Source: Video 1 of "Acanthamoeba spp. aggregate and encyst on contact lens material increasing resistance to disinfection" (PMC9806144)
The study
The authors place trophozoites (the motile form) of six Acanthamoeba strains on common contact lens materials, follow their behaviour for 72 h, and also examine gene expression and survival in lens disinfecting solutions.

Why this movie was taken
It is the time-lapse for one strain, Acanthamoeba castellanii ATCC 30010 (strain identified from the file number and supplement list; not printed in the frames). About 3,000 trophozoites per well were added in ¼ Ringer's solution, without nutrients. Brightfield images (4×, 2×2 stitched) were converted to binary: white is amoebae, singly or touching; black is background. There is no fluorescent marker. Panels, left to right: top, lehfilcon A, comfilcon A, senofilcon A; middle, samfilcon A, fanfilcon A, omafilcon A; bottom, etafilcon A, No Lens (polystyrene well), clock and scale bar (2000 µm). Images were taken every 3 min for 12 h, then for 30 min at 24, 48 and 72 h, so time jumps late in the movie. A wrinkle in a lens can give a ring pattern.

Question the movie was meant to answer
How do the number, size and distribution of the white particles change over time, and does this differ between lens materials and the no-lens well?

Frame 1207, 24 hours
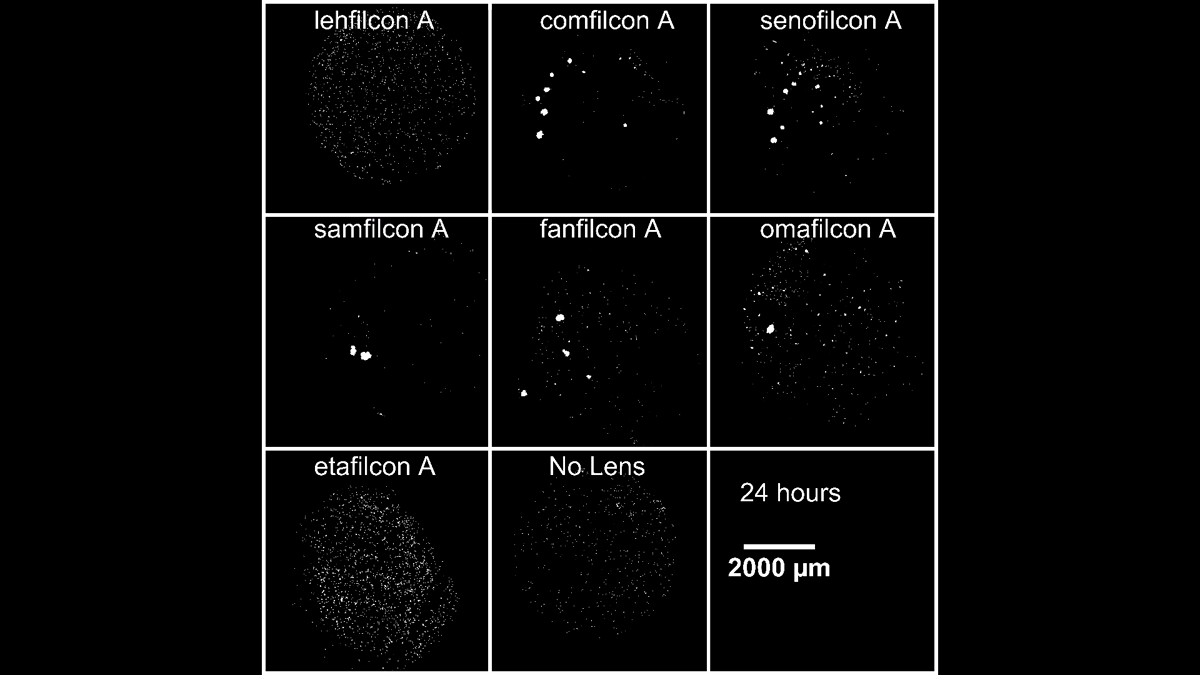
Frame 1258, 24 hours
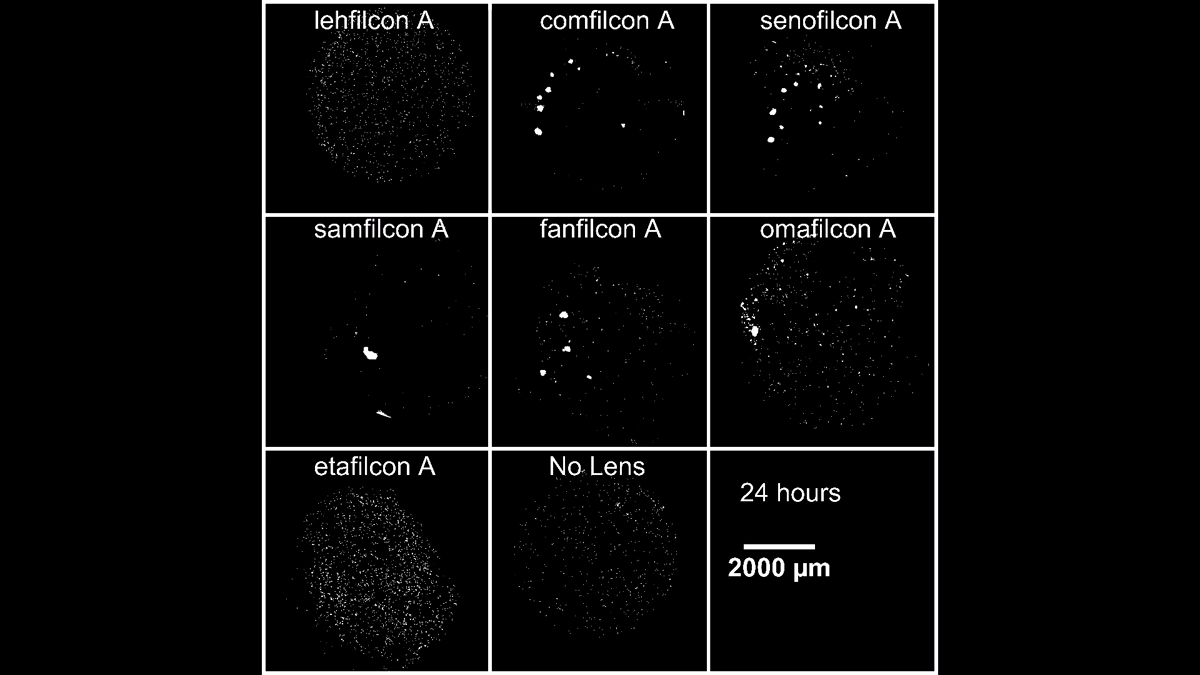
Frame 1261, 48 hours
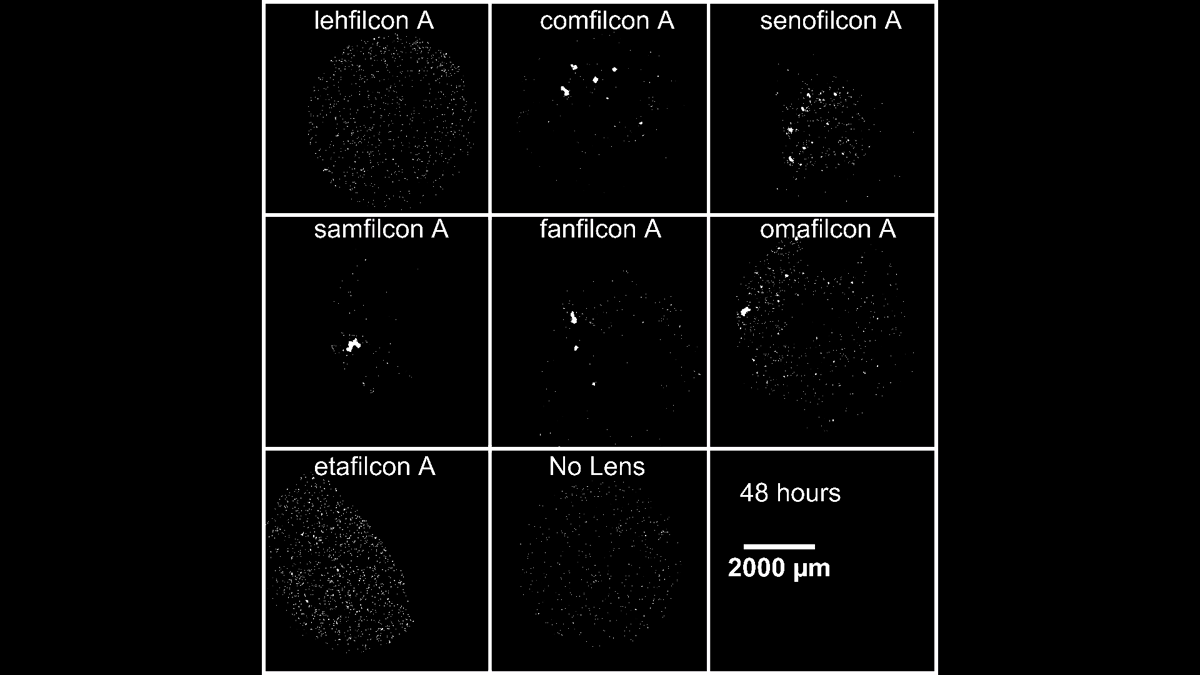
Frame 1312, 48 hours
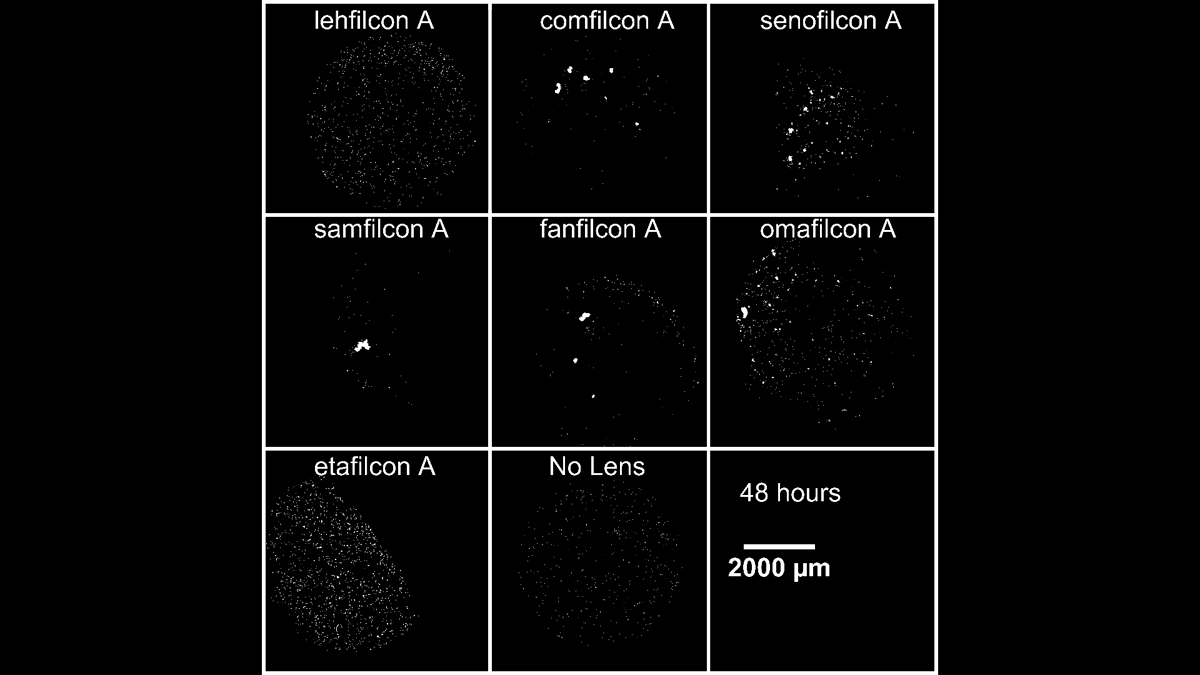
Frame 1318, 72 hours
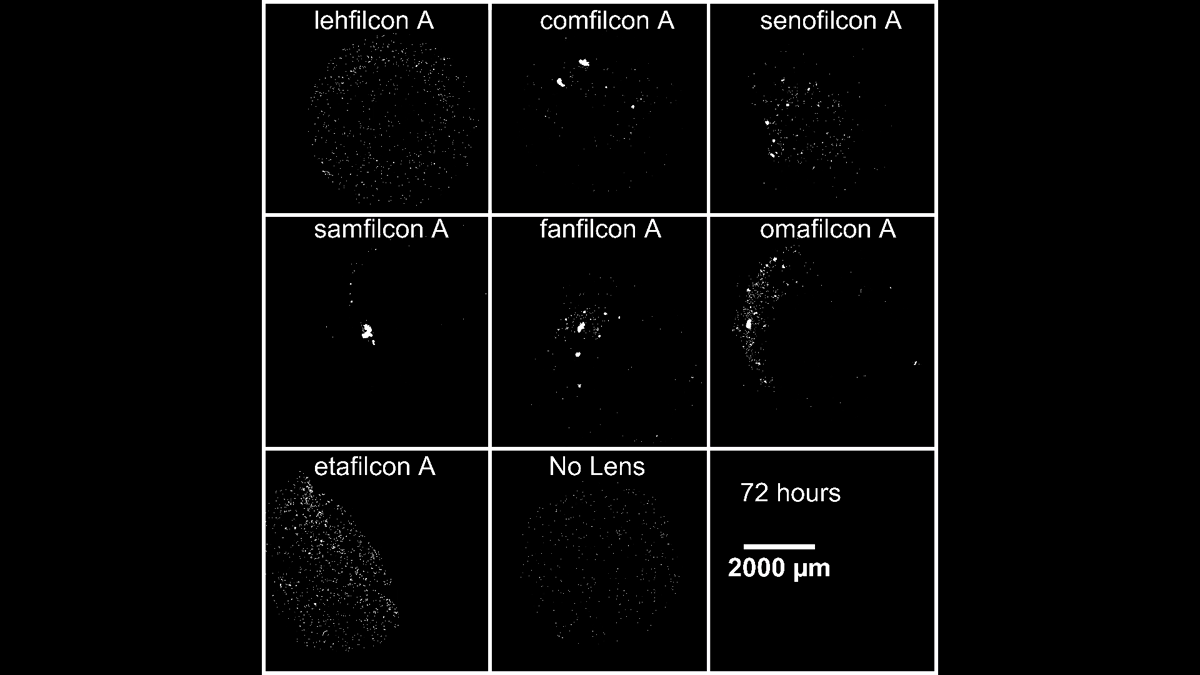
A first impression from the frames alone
Late aggregates seem to lose the ability to round up, like a fluid becoming solid. In the first 8 h, fused clumps usually become compact within about an hour or less. At 24 h samfilcon A's two masses join with a notch, are still bent and lobed at 48 h, and remain lobed at 72 h. Fanfilcon A's main mass stays elongated at 48 h while rotating as one body. Arrested rounding suggests that cells inside have stopped rearranging, perhaps because starvation weakens actomyosin tension, adhesion strengthens, or cells secrete matrix or encyst within the clump. Larger size would also slow rounding.

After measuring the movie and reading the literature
Old amoeba clumps stop rounding up
In one recording of one Acanthamoeba strain, 20 of 21 joined clumps became round in the first half day (typically within 40 minutes), but none of six elongated clump records at 48 and 72 hours did so within 27 minutes; four other recordings do not show this switch, and its cause is untested.

Limits first: the cause could not be tested, since the movie has no marker and long unrecorded gaps, and the test in other strains came out against a general rule. None of four other movies opened shows the same early-to-late switch.

Clumps of motile cells can behave like slow liquid drops: when two touch, they merge and round up. In this ATCC 30010 movie, 20 of 21 mergers between 2 and 11 h became compact, with a median of about 38 min, and the last three took 12 to 27 min. When elongated clumps were followed for 27 min, 25 of 36 early ones became nearly round, against none of six at 48 and 72 h of similar area. The six come from three lenses. Elongated shapes rose from 1% of clump-images at 9-12 h to 79% at 48 h and 76% at 72 h, at any of three thresholds. Late shapes overlapped themselves better after rotation (0.80 and 0.85, against 0.62), although fanfilcon's mass at 48 h flexed or tumbled.

The two clumps first reported are not the strongest cases. Samfilcon's mass is lobed rather than elongated, its solidity did not recover in two of two sessions, and it is larger than any early match, so size remains open. Fanfilcon's main mass was still compact at 24 h and became elongated in an unseen gap. Shapes at 48 and 72 h match no better than mirror images. What is shown is lack of rounding within half an hour, not a shape frozen for days.

Other strains differ. In Video 4 clumps round poorly from 4 h onward. In Video 2 no clump was elongated at 48 h, and in Video 3 only one of 22 clump-images was. Figure 5 shows irregular clumps already at 6 to 12 h in two strains.

Slower cell rearrangement through lost motility and encystment is the leading inference. Lone cells here become more stationary, and staining of another strain shows cellulose-positive cells and possible matrix. Against it, encystment is reported from 4 h while fusions here stay fast to 11 h, active cells persist to 72 h, most cells leave a 24-h spheroid in Video 7, and lone-cell slowing does not track clump rounding across movies. Joining, handling and erosion in the gaps are nearly as likely.

The paper plots count and size; Figure 4A shows irregular 72-h clumps, probably this same replicate. The nearest paper opened reports departures from liquid-drop fusion in human spheroids. Left as new is the rounding measurement in one movie. Recording from 12 to 48 h in all six replicates would decide it.

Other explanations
1. Joining in the gaps, handling and erosion (about 35%). For: masses are re-positioned between sessions (samfilcon about 2 mm from 12 to 24 h) and one fanfilcon clump drifts about 650 µm in 30 min at 24 h; 48- and 72-h shapes do not match; single cells surround fanfilcon and omafilcon masses at 72 h; fanfilcon's 48-h mass (about 50 px) is no larger than its compact 24-h mass (47 px), so adding its clumps without loss does not fit. Against: joining alone does not explain the lack of relaxation within sessions. May coexist with the main explanation.
2. Size alone: against it for comfilcon, fanfilcon and omafilcon. Not excluded for samfilcon (93-96 px; no early match above 81 px).
3. Lens fold or wall holds the mass (about 10%): against, fanfilcon and omafilcon turn at 48 h; possible for samfilcon at 72 h. No brightfield image to test it.
4. Projection or focus (about 10%): a flattened round clump tipped on its side could look long; untestable in binary images. Threshold is rejected. Lone-particle size is stable (1.11, 1.16, 1.12, 1.17 px), a weak focus check because it sits near one pixel.
5. Sampling: late clumps were caught at unknown age, early ones often just after joining. Prevalence rising from 1% to 79% makes this insufficient alone.

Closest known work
Nearest opened: PMC7387529 (passages), human-cell spheroid fusion that departs from the liquid-drop model, with matrix suggested as the reason. Same: whether fusing aggregates behave as liquids. Different: animal cells; no starving amoebae.
PMC9806144 (source, opened): same movie; aggregation, encystment and possible matrix. Left as new: the rounding times (20 of 21) and their absence late (0 of 6) in one movie.
PMC8358442 (abstract only): ovarian cancer spheroids mature from coalescing clusters to smooth spheroids with immotile cells; similar maturation, but the late form is smooth.
PMC12626805 (abstract only): Acanthamoeba motility and encystment over 72 h; single cells, not clumps.
PMC9283445 (abstract only): A. castellanii encystment multi-omics; no aggregate mechanics.
Six searches found no paper on Acanthamoeba clump coalescence; they cover only open titles and abstracts.

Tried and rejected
Size alone, rejected for three lenses, open for samfilcon. Threshold artefact, rejected. Gradual slowing within 12 h, rejected: the latest fusions are among the fastest. Arrest from the 24-h samfilcon fusion, not usable: about 12 min recorded after contact. One shape kept from 48 to 72 h, not supported. General late arrest across strains, not supported: 0 of 4. Technical failures: a check gave no output; a check used the wrong panel grid for other movies, only its main rows are used; a check's grid failed for Video 4, replaced in checks. Fanfilcon single-cell persistence in a check is dominated by clumps and not used.

